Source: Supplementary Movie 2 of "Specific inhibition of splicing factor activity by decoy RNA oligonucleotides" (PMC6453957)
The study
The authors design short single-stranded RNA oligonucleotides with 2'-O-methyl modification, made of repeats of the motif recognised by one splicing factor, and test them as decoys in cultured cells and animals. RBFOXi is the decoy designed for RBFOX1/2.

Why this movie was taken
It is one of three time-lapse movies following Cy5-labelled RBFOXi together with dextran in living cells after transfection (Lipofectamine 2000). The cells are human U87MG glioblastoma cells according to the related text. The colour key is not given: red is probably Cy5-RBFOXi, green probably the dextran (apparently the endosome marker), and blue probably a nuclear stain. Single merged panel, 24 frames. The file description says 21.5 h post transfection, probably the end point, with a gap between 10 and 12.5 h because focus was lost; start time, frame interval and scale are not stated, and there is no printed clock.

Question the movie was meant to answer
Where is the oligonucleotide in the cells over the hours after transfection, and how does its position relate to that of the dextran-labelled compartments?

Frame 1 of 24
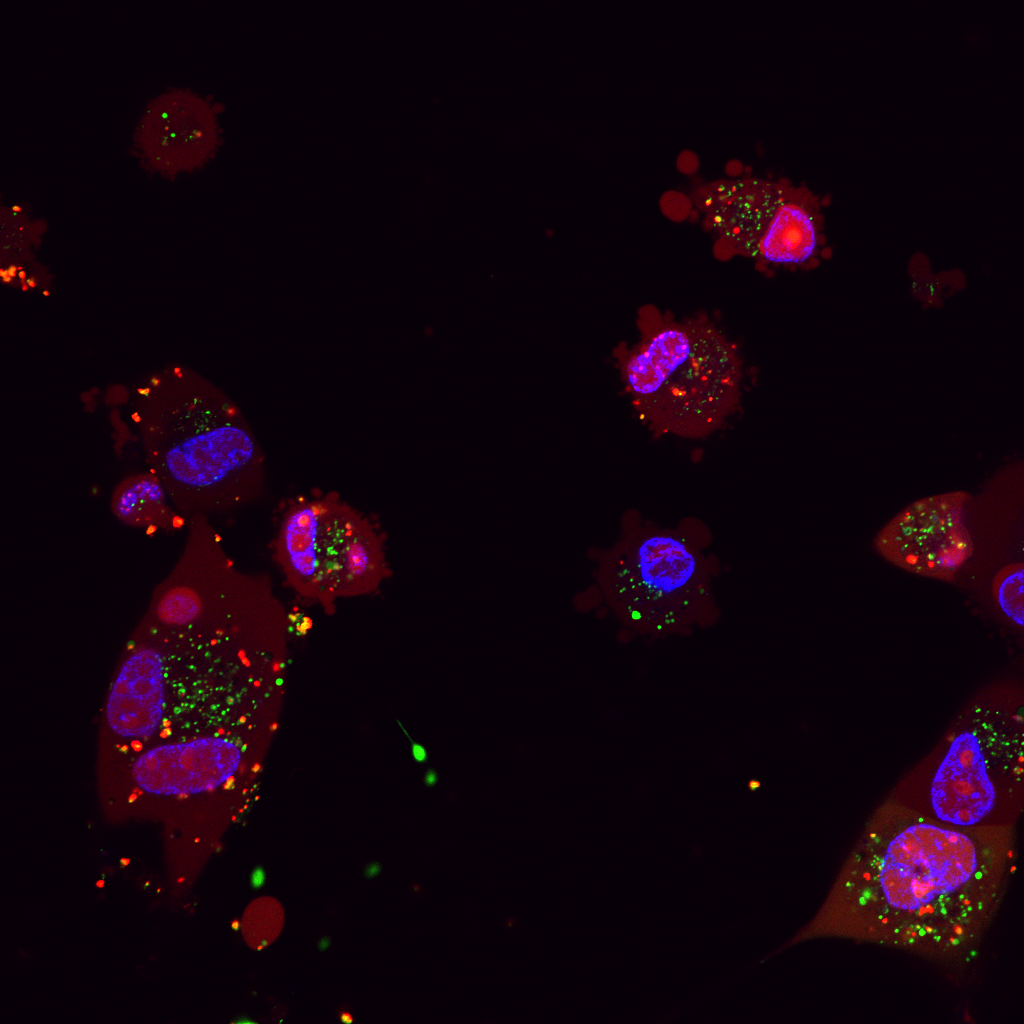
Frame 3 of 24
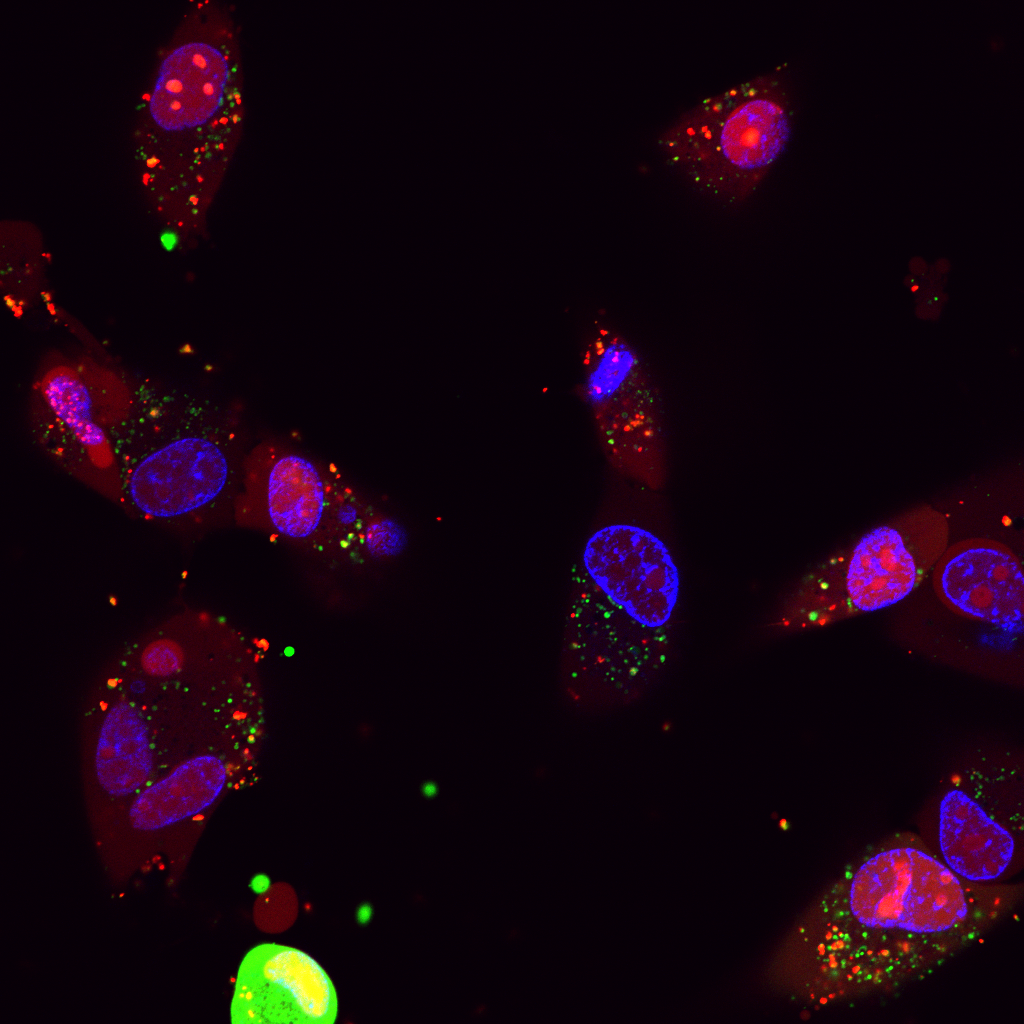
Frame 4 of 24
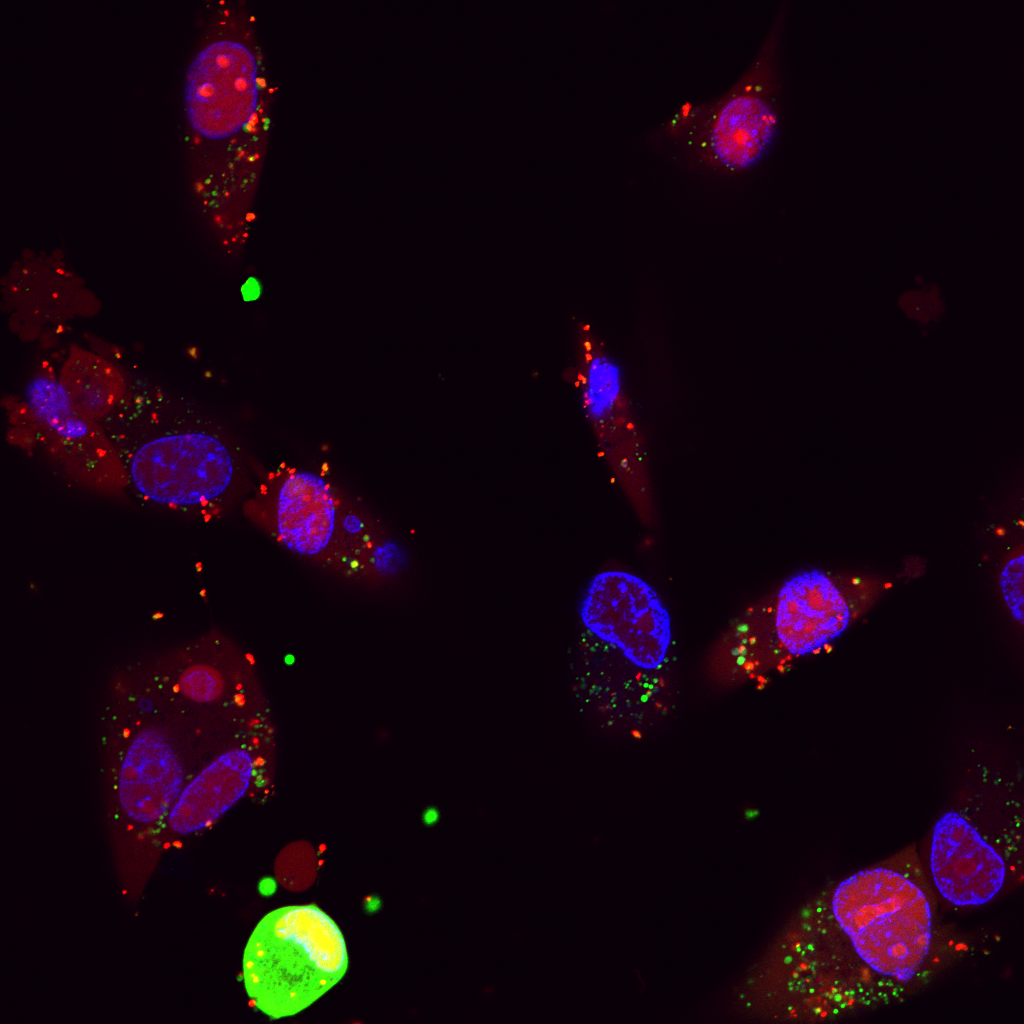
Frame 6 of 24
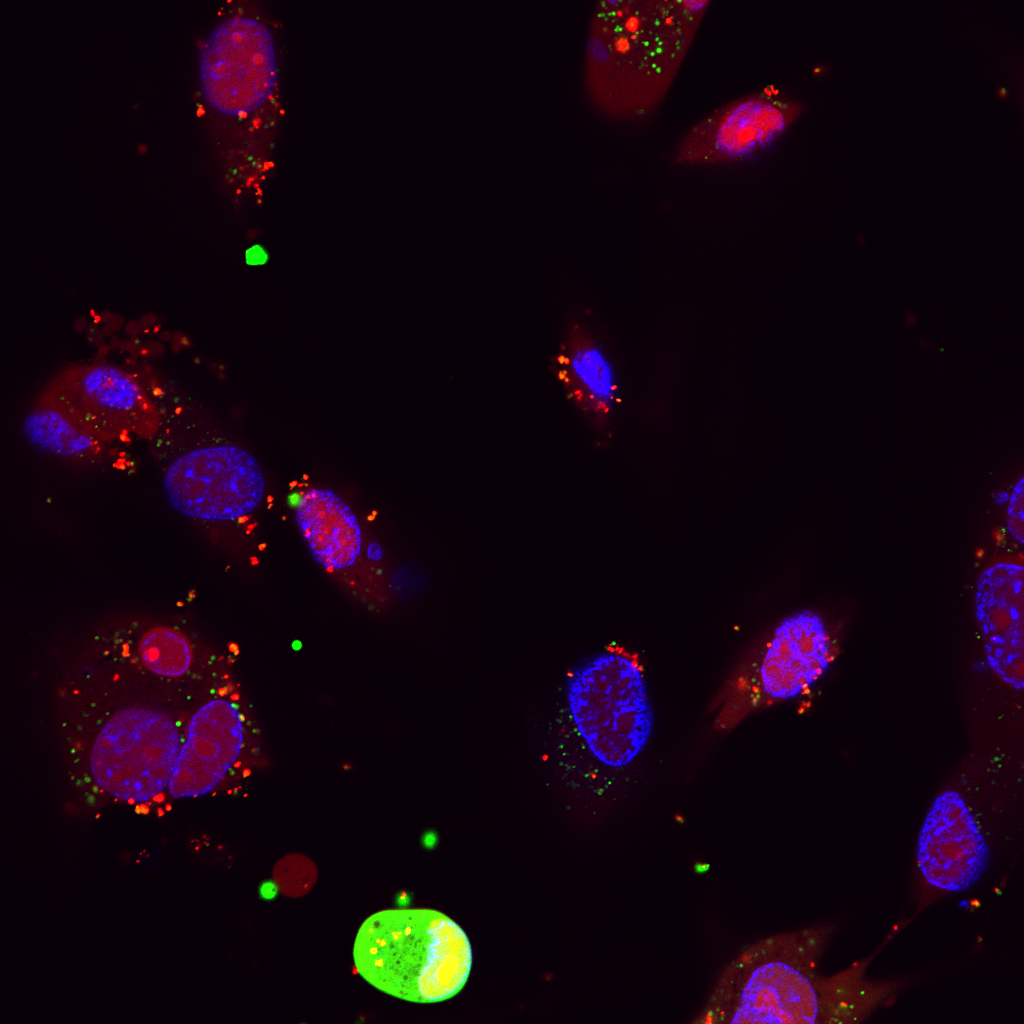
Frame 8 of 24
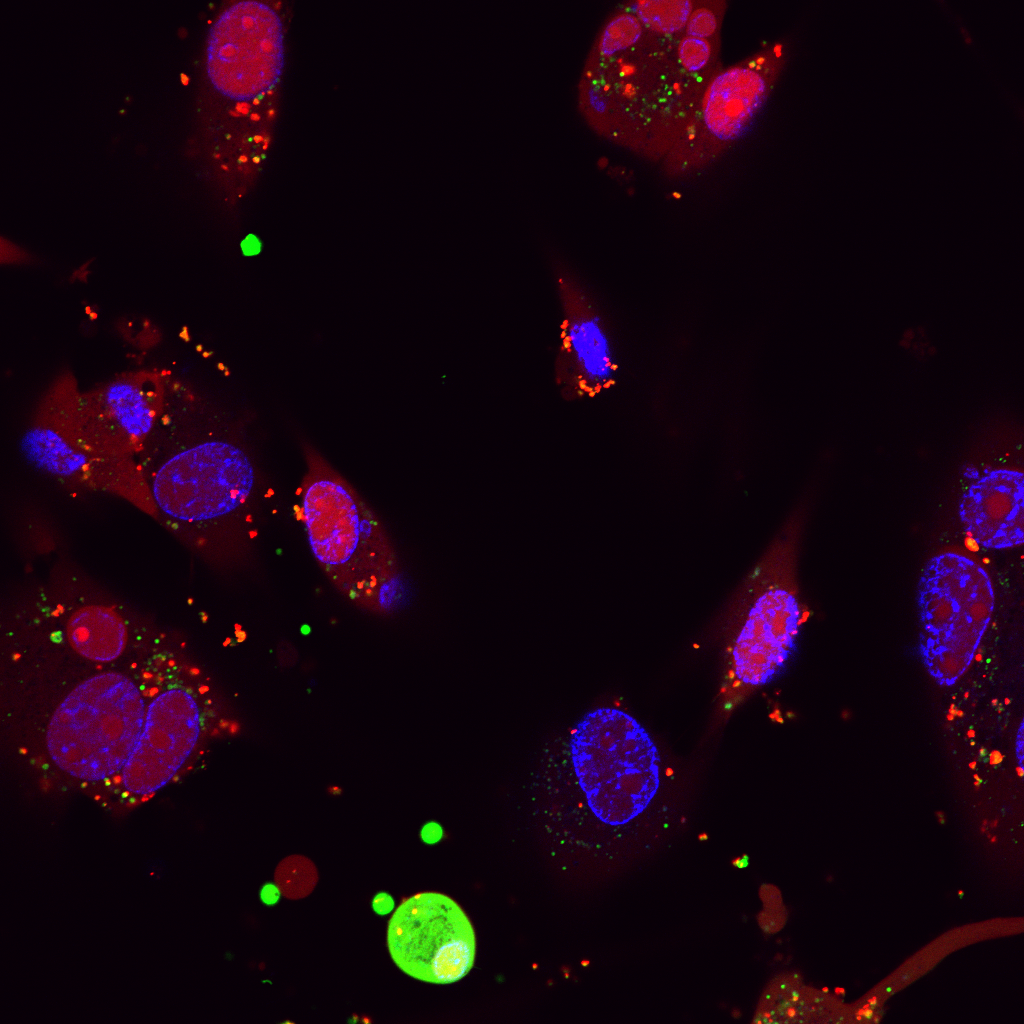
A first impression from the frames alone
Two nuclei abruptly lose RBFOXi enrichment as their chromatin is compact or compacting, and never regain it. Seen: diffuse nuclear RBFOXi falls to about the cytoplasmic level in one or two intervals. It stays at parity to the end, even as the cytoplasm brightens, while dextran stays in puncta. Neighbouring nuclei keep their load through strong deformation. Inference: the nuclear barrier or the nuclear binding sites failed without plasma membrane failure. Permanent parity is odd, because ruptured envelopes are often resealed in other cells. If RBFOXi were held only by nuclear binding, loss could mean the binding partners left the nucleus.

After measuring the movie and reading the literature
Two nuclei suddenly lose their decoy RNA
In two tumour cells of one movie, a short decoy RNA concentrated in the nucleus fell to about the cytoplasmic level between consecutive frames and did not lastingly return; one of the two nuclei carried a DNA-poor bulge filled with decoy just before, which suggests a leaking nucleus, but no marker of the nuclear envelope was imaged.

What is seen: two nuclei of about 24 tracked in this movie lose their RBFOXi enrichment between consecutive frames. The central one falls from 136 to 75 with cytoplasm at 52 and 51 (frames 1-2); the left one from 128 to 69 with cytoplasm at 48 and 52 (frames 3-4). Both end near parity while the cytoplasm brightens. Neighbours do not change, which excludes bleaching and scaling. A true focus loss elsewhere dims the DNA stain as well and recovers. The search that finds these two finds no abrupt loss in the other two movies (0 of 278 intervals).

What is untested: the cause. There is no envelope marker, NLS reporter, binding-partner label, z-stack or scrambled oligonucleotide, and none can be supplied from these files. Each loss rests on one clear earlier frame.

Several measurements qualify the first reading. Compaction accompanies loss in the central nucleus but not the left one. The central ratio reads 1.7-2.2 for three frames when the cell is thin. Its cytosol gains only 4 units, and total in-plane red falls as the cell section shrinks, so the released oligonucleotide is not accounted for. The left nucleus is out of plane in frame 2 and its later track mixes with a partner.

The left nucleus also shows something the first reader did not mention: DNA-poor bulges full of RBFOXi in frame 3, gone in frame 4. This is one nucleus and one frame. With no diffuse dextran in either cell, envelope failure without gross plasma membrane failure is the best inference, about 55%.

Why it lasts is more open. In the two Movie 1 cells with diffuse dextran, green is about even across the nucleus while RBFOXi remains enriched, and one Movie 1 nucleus loses the diffuse signal gradually, keeping bright bodies. These fit retention by binding, but dextran size is unstated and no partner was imaged.

The passages read in the source paper do not report it; Supplementary Fig. 3B includes the depleted Movie 1 nucleus without comment. Supplementary Figs 2 and 3A were not viewed because the calls ran out. The nearest work opened describes chromatin-free nuclear bubbles that rupture in stressed cells, and laser-broken U87MG nuclei that almost always refill. What remains new is the cargo, an oligonucleotide, and its lack of lasting return in two cells. Stressed, failing cells after lipofection are the simplest account: a new case of a known kind.

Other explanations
1. Loss or change of nuclear binding sites without rupture: about 22%. For: gradual loss in one Movie 1 nucleus with stain rising 121 -> 184 and bright bodies retained. Against: speed in A and B, bulge in B.
2. Plane change or out-of-focus overlap: about 12%. For: single plane, cells reshape strongly between frames 1 and 4, B is out of plane in frame 2, in-plane red total falls in A. Against: DNA stain remains strong in both; a true focus loss dims both channels and recovers.
3. Identity swap in B between frames 3 and 4: about 7%. Against: same place and similar two-lobed DNA outline.
4. Mitotic envelope breakdown: about 3%. Against: interphase-like outline and no division seen.
5. Bleaching or display scaling: about 1%. Against: neighbours unchanged in the same intervals.

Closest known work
Nearest opened: PMC7184752 (passages), a review: in stressed cells chromatin-free nuclear bubbles filled with nuclear protein form and rupture, and nuclear proteins move to the cytosol; envelope leakiness can precede caspases. Same: bulge, then loss. Differs: proteins rather than a decoy oligonucleotide.
PMC10329659 (passages opened): laser rupture in U87MG; NLS-tdTomato leaks and returns in almost all cells. Differs: induced, repaired, protein reporter.
PMC8888659 (passages opened): oligonucleotide endosomal release; no nuclear loss in the passages seen.
Abstracts only: PMC13761373 and PMC12669966 (DNA-poor blebs that rupture); PMC9019733 (oligonucleotide nuclear inclusions and altered nuclear protein localisation); PMC7933600 (oligonucleotide entry to the nucleus).
Left as new: only that a decoy oligonucleotide, not a protein, is the cargo seen to be lost, in two cells, without lasting recovery.

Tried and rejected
Bleaching, scaling, saturation. Simple focus loss (positive example at frames 4-6), unlikely but not excluded without z. Plasma membrane failure (no diffuse green). "Loss always goes with compaction": rejected, 1 of 2. Yellow Movie 1 cell as an abrupt repeat: rejected; its main nucleus falls gradually (102 -> 81 while cytosol rises 55 -> 84) and its second nucleus sinks out of plane. Dextran entry as a rupture marker: unusable, since it is already even across enriched nuclei. Nine literature searches, on titles and abstracts only, gave no report of oligonucleotide lost at nuclear rupture.

